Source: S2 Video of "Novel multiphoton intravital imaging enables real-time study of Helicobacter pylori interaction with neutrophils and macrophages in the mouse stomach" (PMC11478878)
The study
The authors open the stomach of living, anaesthetised reporter mice, hold the inner gastric mucosa under a suction-ring window, and film immune cells by multiphoton microscopy with live drift correction, in mice with or without H. pylori infection.

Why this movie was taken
It is the uninfected control, from a CX3CR1-eGFP mouse. Green is CX3CR1-eGFP (macrophages). Red is anti-Ly6G-PE, injected intravenously 15 min before imaging to label neutrophils. Blue is second harmonic generation (SHG); this caption says it marks the stomach crypts, while other captions in the paper assign it to vessels. White and magenta signals are not explained. There is one panel. The methods give live imaging at 30-40 µm depth, with z-steps of 2-3 µm. The printed clock runs from 0:00 to 7:43, with no unit given; probably min:s, so about 20 s between distinct frames. Scale bar 80 µm.

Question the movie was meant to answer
In mucosa without infection, how many labelled neutrophils are in view, and how do they and the macrophages behave over time?

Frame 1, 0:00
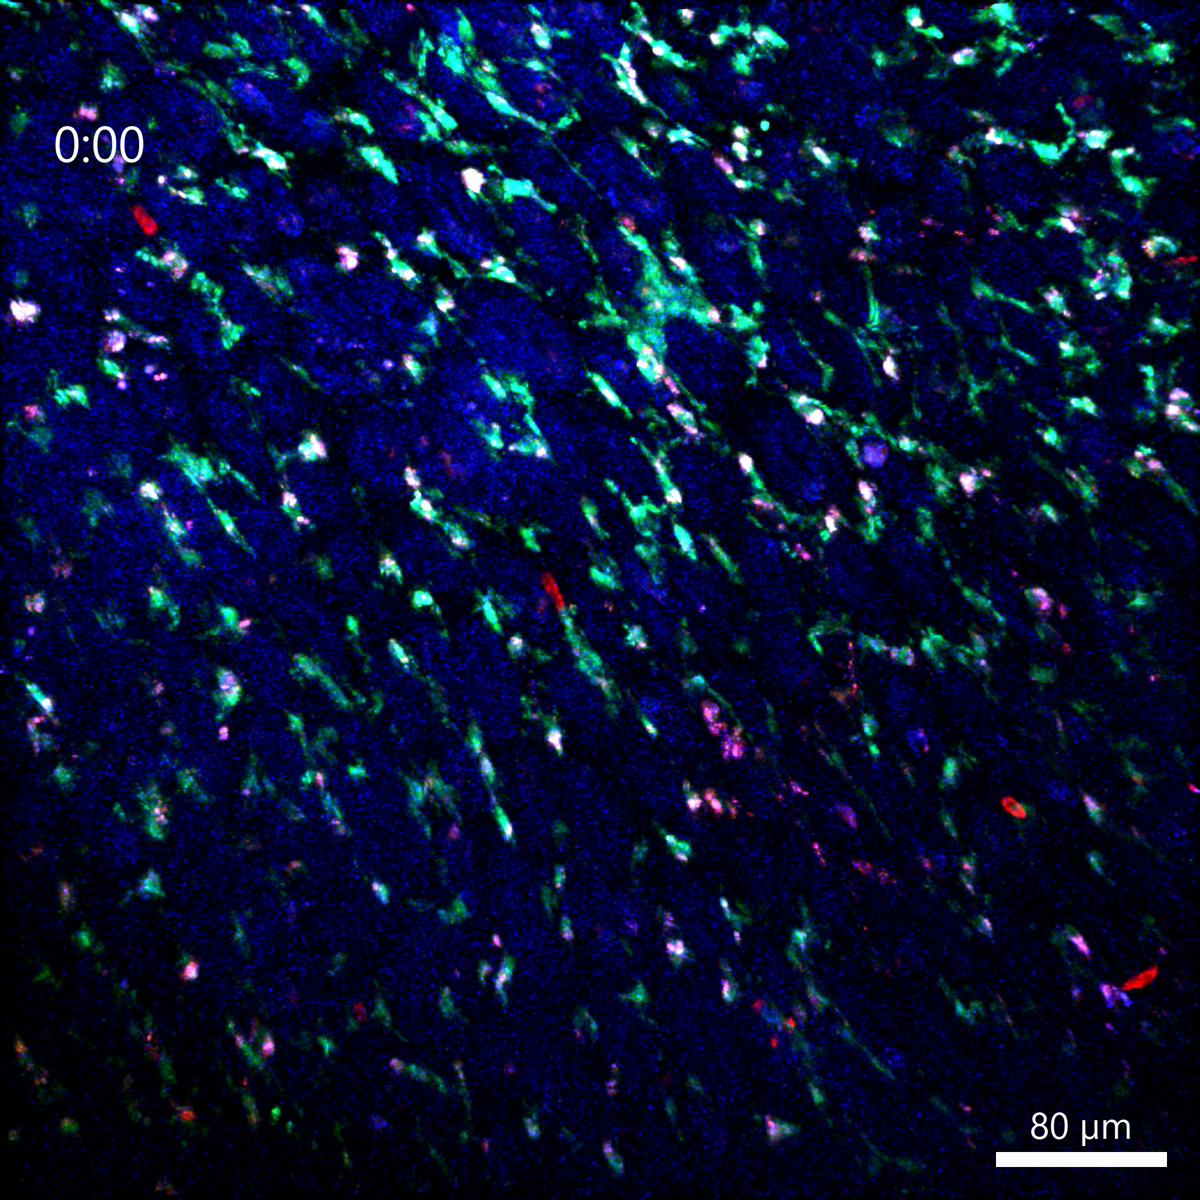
The stomach lining is at rest, with a dense resident macrophage network and very few neutrophils. Gastric glands are packed side by side, and the thin lamina propria between them carries capillaries and immune cells. CX3CR1-eGFP marks mainly macrophages here, though monocytes and some dendritic cells also express CX3CR1. In other mucosae such cells stay in place, sampling their surroundings with processes and clearing debris. Here they are spindle-shaped or branched, and many lie along a shared diagonal, as expected of cells squeezed between glands. SHG is too diffuse to outline crypts or vessels reliably.

Anti-Ly6G-PE picks out only about four bright, compact cells, plus a sliver of one at the edge of the field, all well separated. Several are elongated, roughly 15 µm long, which would suit neutrophils squeezed into capillaries, and an antibody given into the blood 15 minutes earlier should reach circulating cells first. A single frame cannot show whether they are inside vessels or crawling in tissue. Many macrophages contain or adjoin spots bright in all channels, probably autofluorescent lysosomal material, so I don't count these as neutrophils.

The movie now tests whether, without H. pylori, neutrophils merely pass through or stay and gather, and whether macrophages move.

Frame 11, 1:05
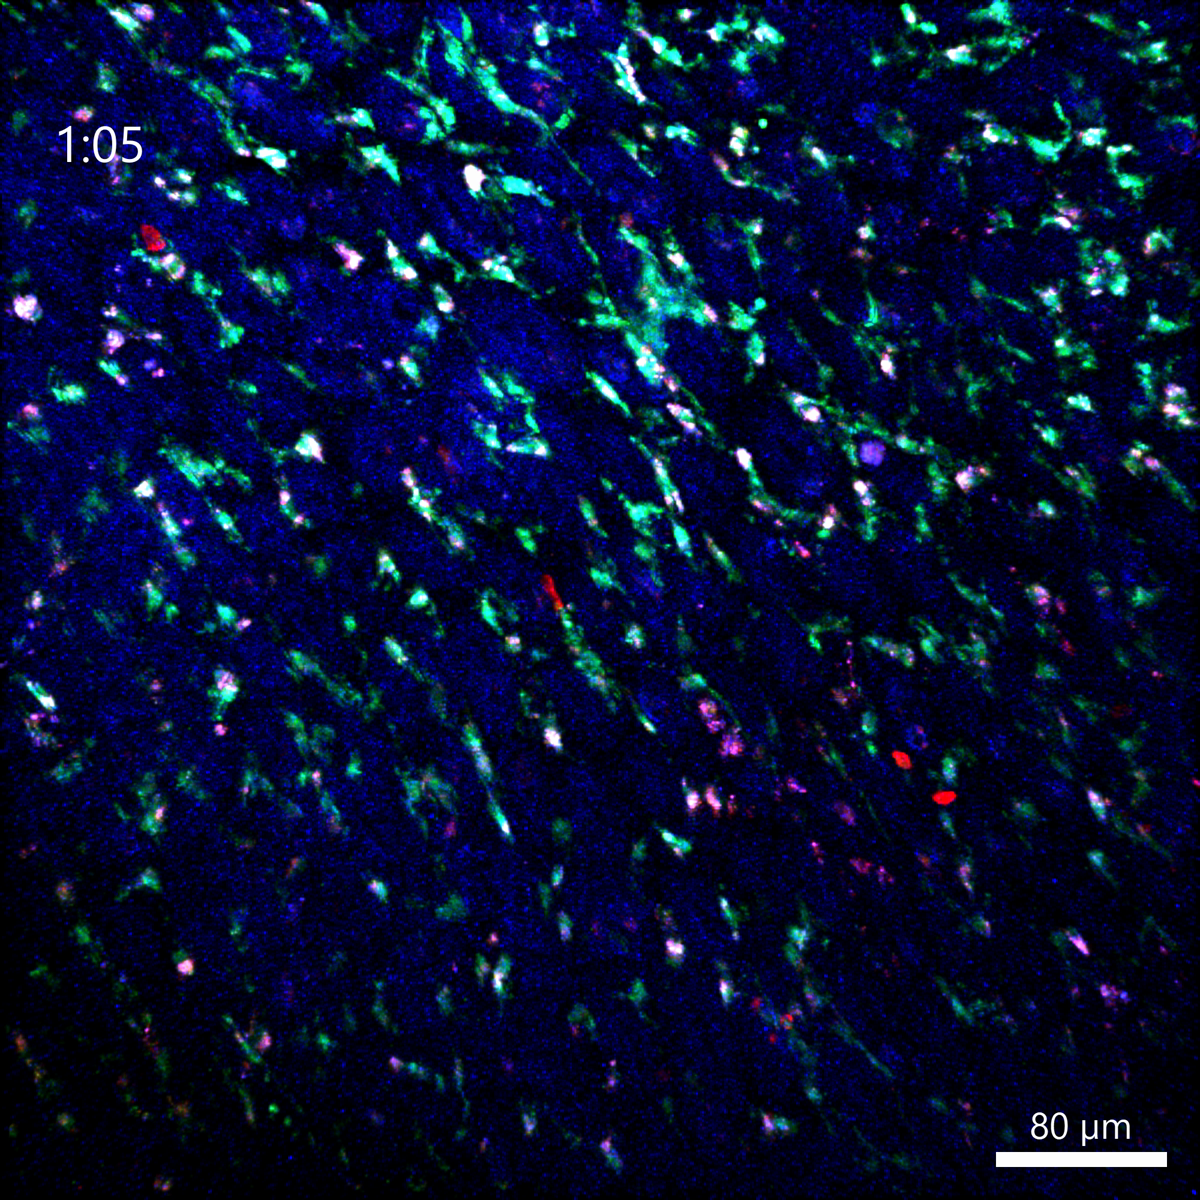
The uninfected mucosa is being patrolled by neutrophils that mostly pass through, while its macrophages stay put. The two Ly6G-labelled cells on the right at the start have gone, and two others now sit about 27 µm apart some distance away. In between, labelled cells rise briefly to about six or seven at scattered sites, and each newcomer is gone by the next distinct time point about 20 s later. The surrounding macrophages kept their places, so a focus shift cannot easily explain this turnover. It is too quick for crawling and most likely reflects cells carried through capillaries by blood flow. I can't link these sightings into tracks, so the new pair is not evidence of clustering.

Two neutrophils persist. The central one stays lodged, while the upper-left one advances about 9 µm toward a neighbouring macrophage in uneven steps, pausing in the middle. If the clock is min:s, that suits crawling, perhaps along a vessel wall. As it nears, a process of that macrophage curls up by about 5 µm along its flank. This may be a response or chance remodelling; contact is unproven. No macrophage migrates, and neutrophil numbers are back to about four.

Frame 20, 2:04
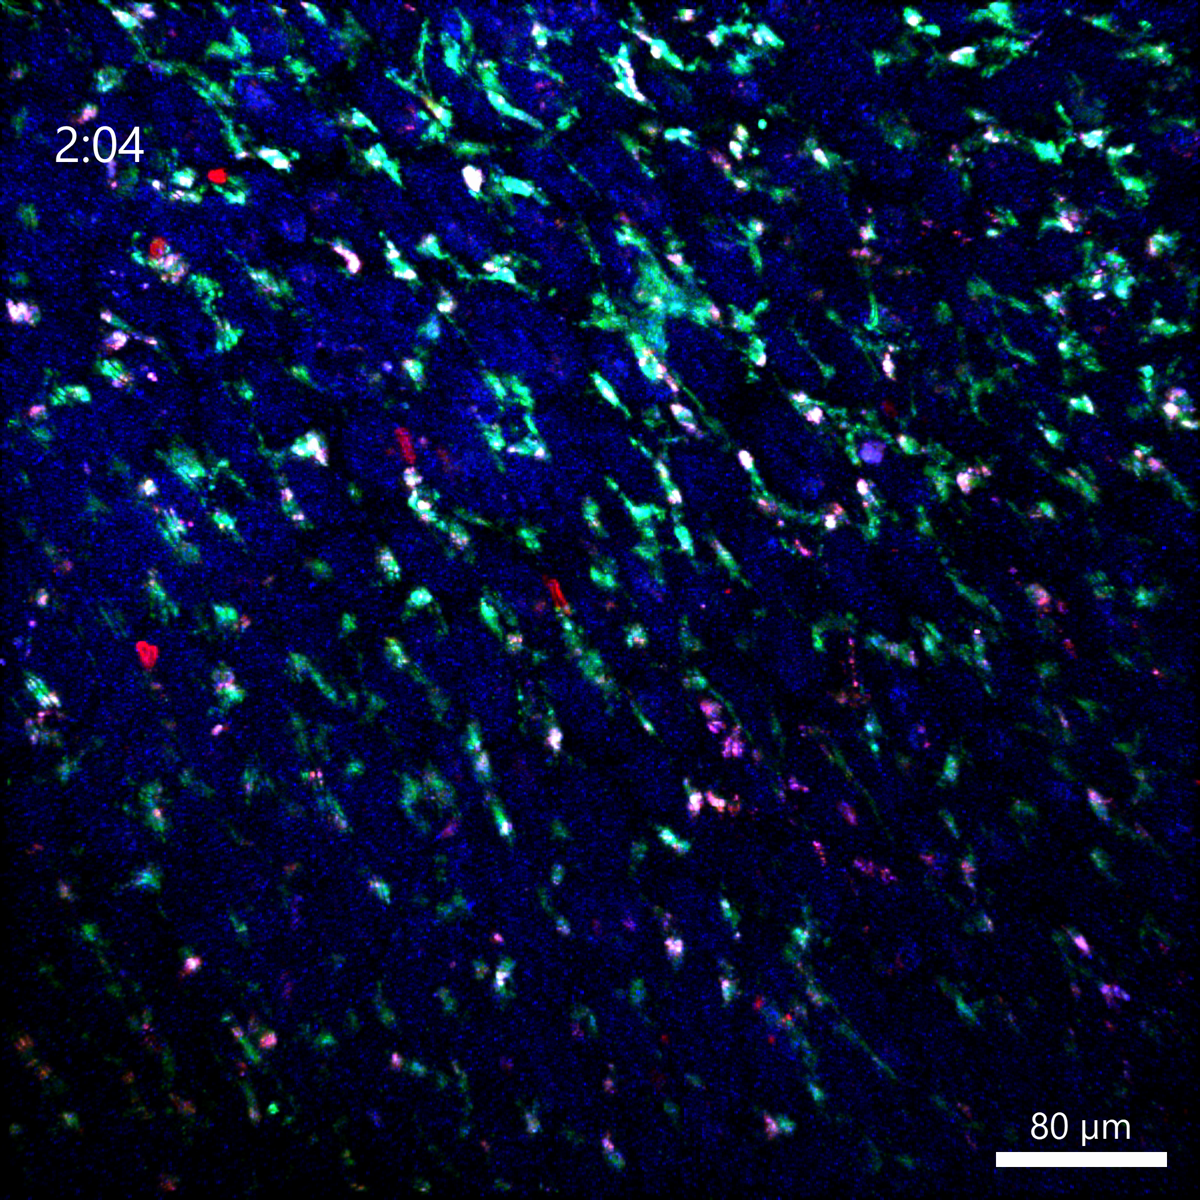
Neutrophils continue to pass through uninfected mucosa without accumulating, but a newcomer now stops here. The close pair is gone by the next distinct time point, which supports reading it as a chance meeting rather than clustering. Ly6G-labelled cells in view rise briefly to about seven, fall to three, then return to five, so supply fluctuates without a sustained build-up. One transient signal forms a curved line roughly 40 µm long with a break in it, more likely two cells following each other along a capillary than one stretched cell.

The newcomer, elongated just beyond a string of macrophages left of centre, stays for the rest of the interval and shifts only a few micrometres toward them. It has probably lodged in, or is crawling along, a narrow capillary. The central neutrophil remains lodged. The upper-left one creeps about 5 µm further, mostly in the last step, shortens from about 15 to 10 µm and dims. It now lies in a recess of its macrophage, with CX3CR1-eGFP processes on two sides of it. That suggests close apposition and perhaps a local macrophage response, though the two could lie at slightly different depths. Other macrophages hold position.

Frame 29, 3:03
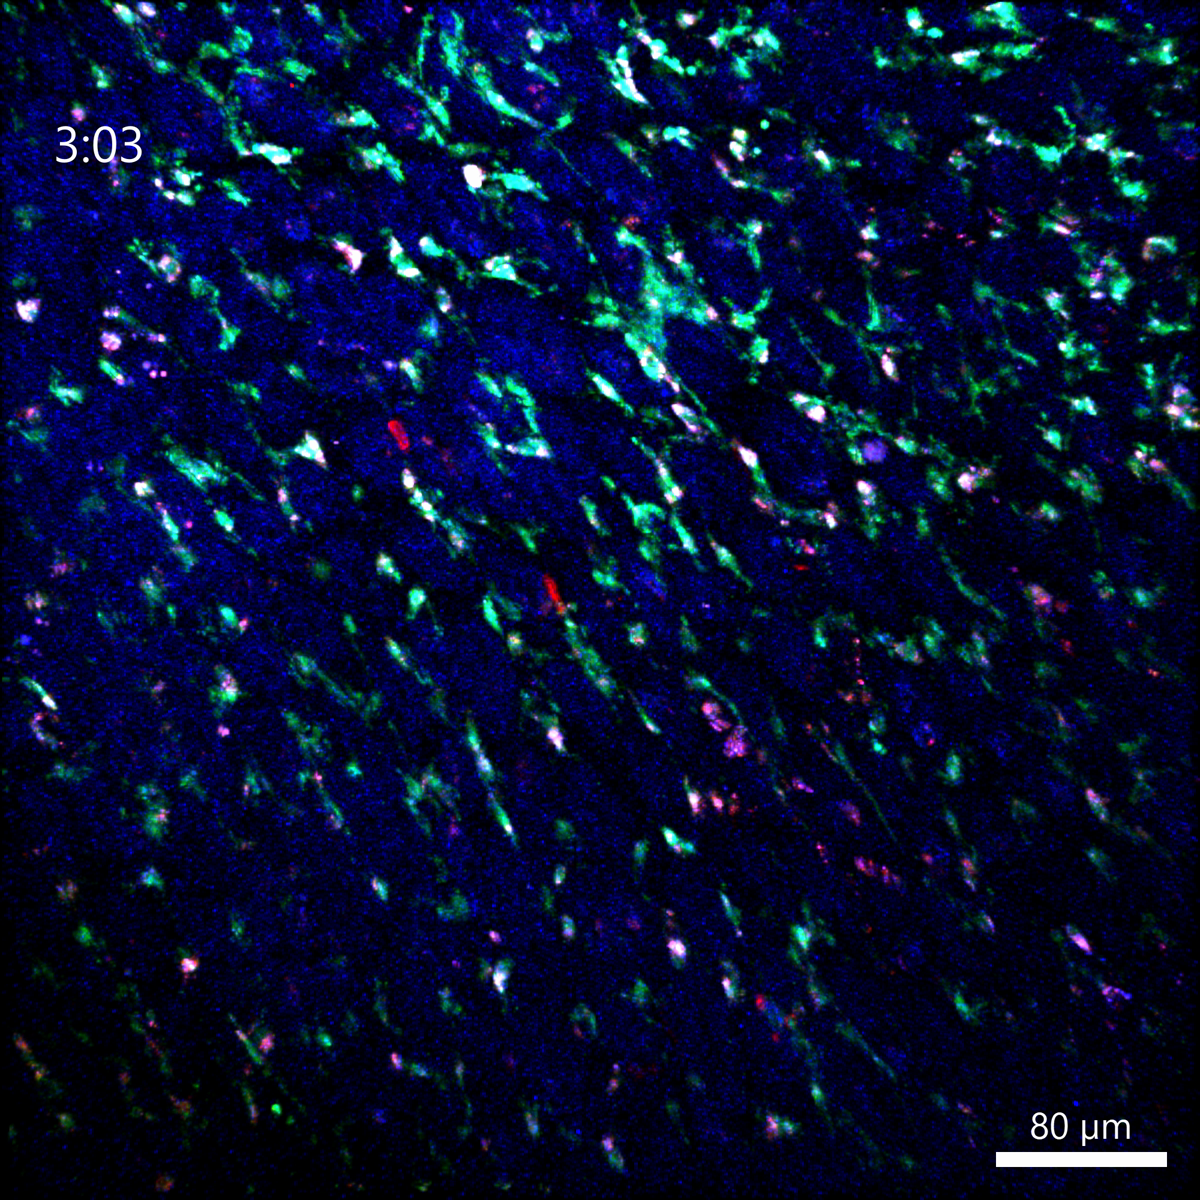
Neutrophils are leaving this uninfected mucosa faster than new ones stop, so about two Ly6G-labelled cells are now clear, down from five. Three on the left disappear by the next distinct time point, including the slow crawler that had reached its macrophage. That macrophage remains, with no Ly6G signal retained inside it, so nothing here shows engulfment. Its process still reaches along the vacated space at that moment, then shortens or leaves the plane by about 20 s later. The macrophage had therefore probably been shaped around the neutrophil, which was swept away or moved deeper.

The newcomer beside the macrophage string stays for one more time point, lengthened to about 23 µm, and vanishes. A neutrophil then occupies the same place, centred within about 1 µm, in the same orientation but shorter, at about 17 µm. The nearby macrophages stay in view throughout, so a general loss of focus is unlikely. Either the cell briefly left the plane or a second lodged in the same narrow capillary, so I don't count this as one continuous stay. The central neutrophil stays put throughout, probably held in a vessel. The macrophages neither migrate nor gather around these cells.

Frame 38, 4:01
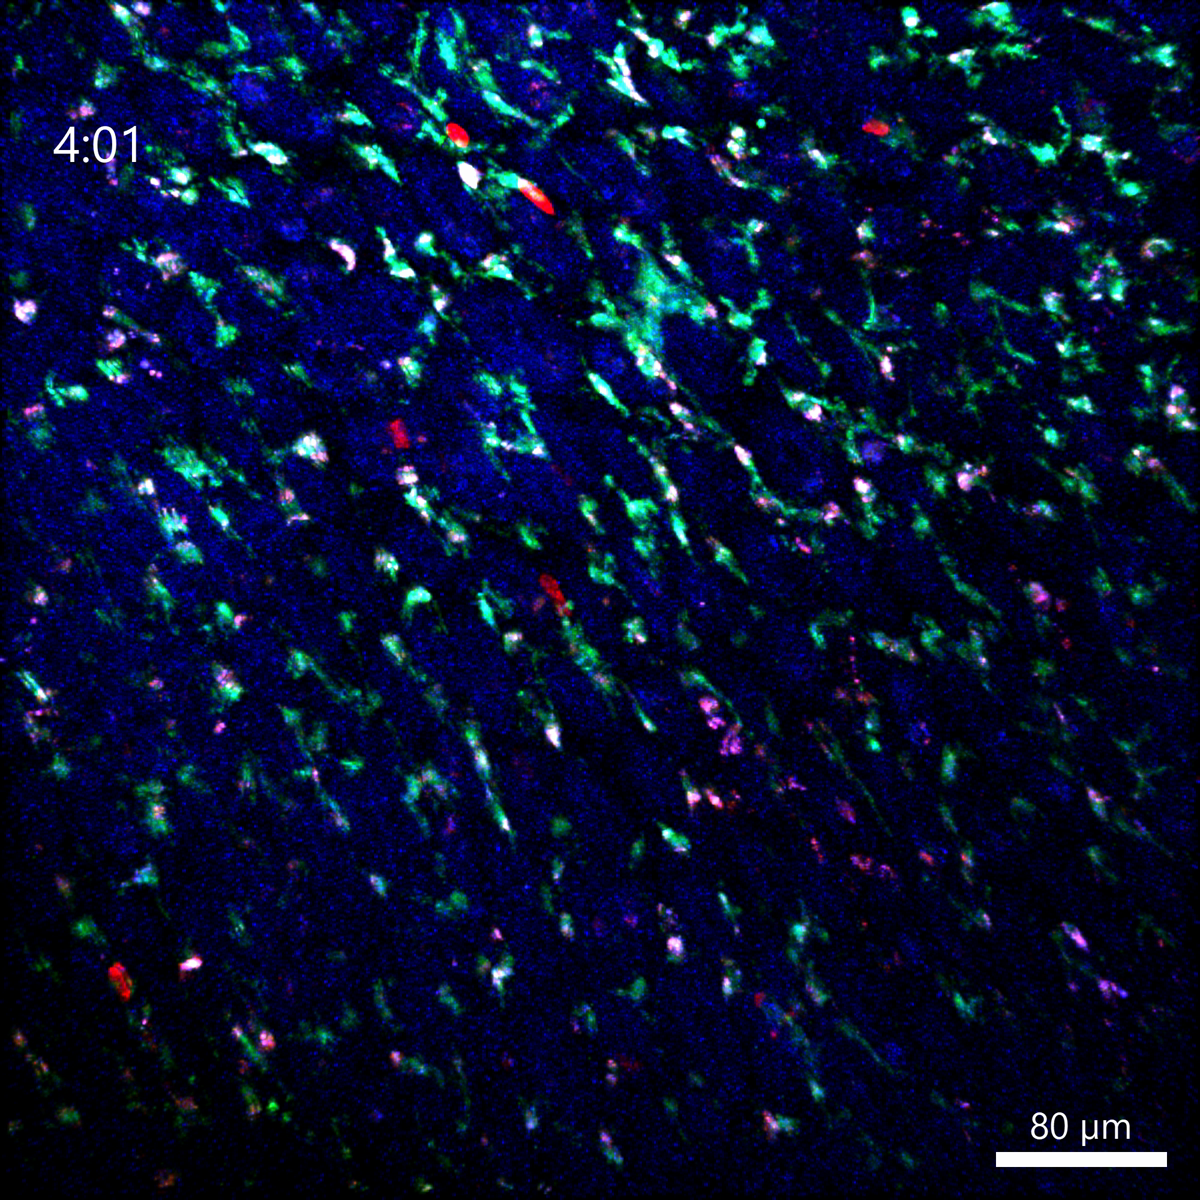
Blood probably keeps delivering neutrophils to this uninfected mucosa, but only two stay. Ly6G-labelled cells rise from two to four, then about five and now six, yet the added cells differ at each distinct time point. Two appear on the left and are gone about 20 s later; two bright ones then appear just beyond the central macrophage and vanish in turn; now four others lie at scattered sites. This growing count therefore reflects variable delivery, not recruitment. Two of the latest arrivals lie close to macrophages, one stretched to roughly 20 µm as if squeezed in a capillary, but a single sighting cannot show contact.

The central neutrophil and the one beyond the macrophage string both hold position all minute, so the latter has truly arrested, most likely lodged or adherent in a narrow vessel. Its changing outline is unreliable, because neighbouring macrophages show comb-like motion distortion at the same moments. The macrophages themselves neither migrate nor converge on either arrested cell.

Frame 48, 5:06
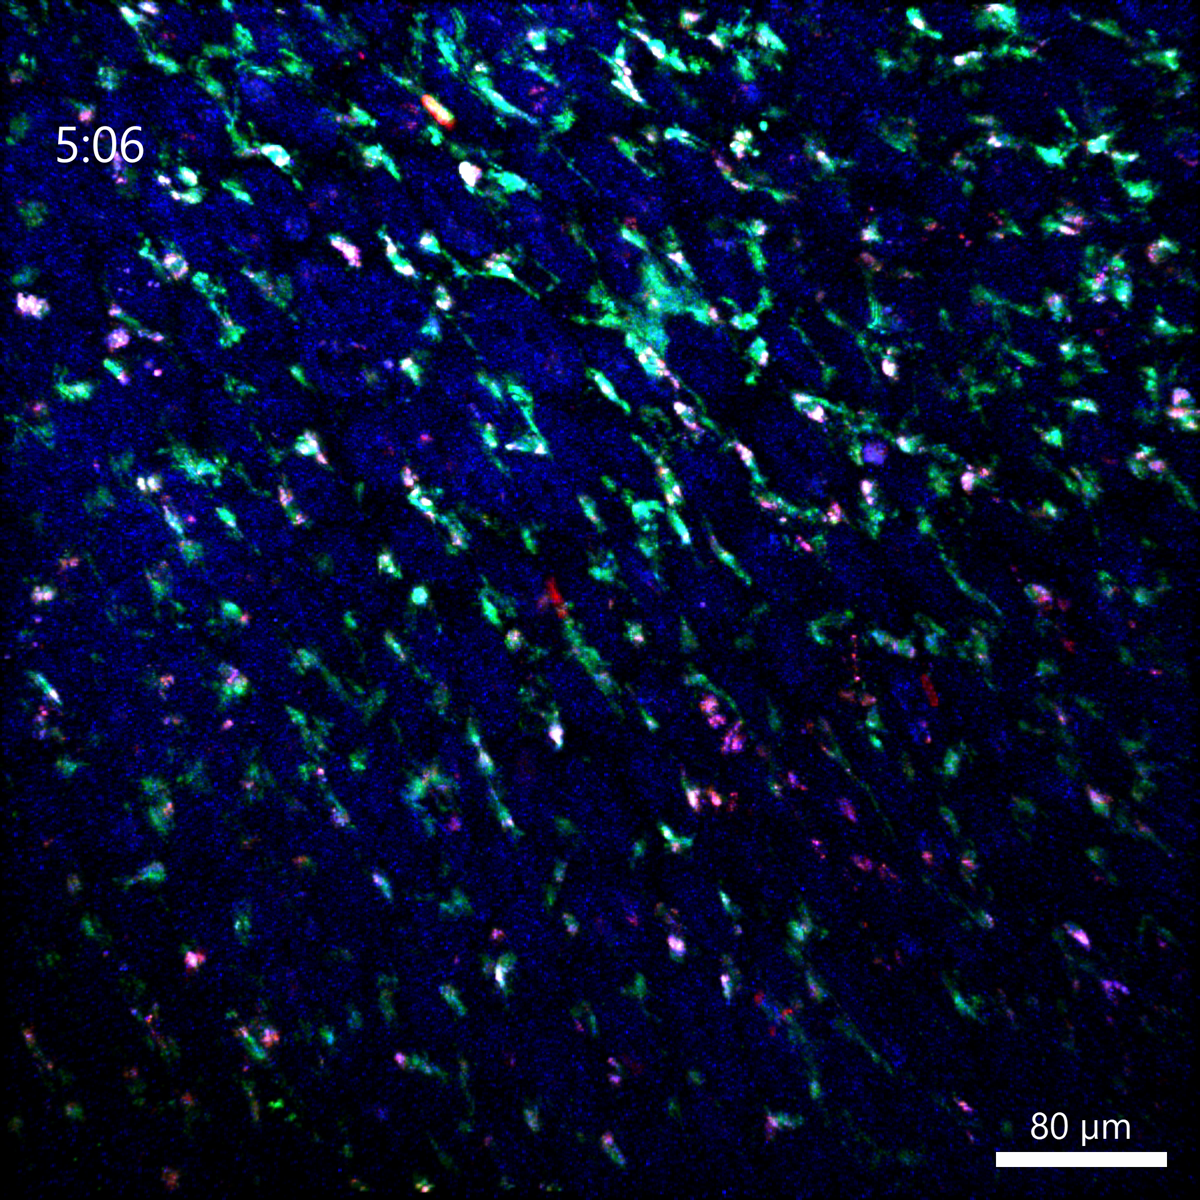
Blood appears to deliver another burst of neutrophils to this uninfected mucosa, but the tissue does not retain them. All four scattered Ly6G-labelled cells vanish together by the next distinct time point, while others at new sites, mostly toward the right, raise the total to about eight, the highest so far. One is a thin streak roughly 30 µm long, probably a cell stretched or moving in a capillary during the scan. These are replaced again, and about three labelled cells remain, including a faint one on the right.

The neutrophil beyond the macrophage string stays for part of the interval, then disappears while its neighbouring macrophages remain visible. I called it truly arrested; its stop was temporary, ended perhaps by release into flow or a move out of plane. Only the central neutrophil persists, now narrower and dimmer.

A newcomer near the upper macrophages shows mixed Ly6G and CX3CR1 signal. It may simply overlap a macrophage, so this is not evidence of engulfment. The macrophages still do not converge.

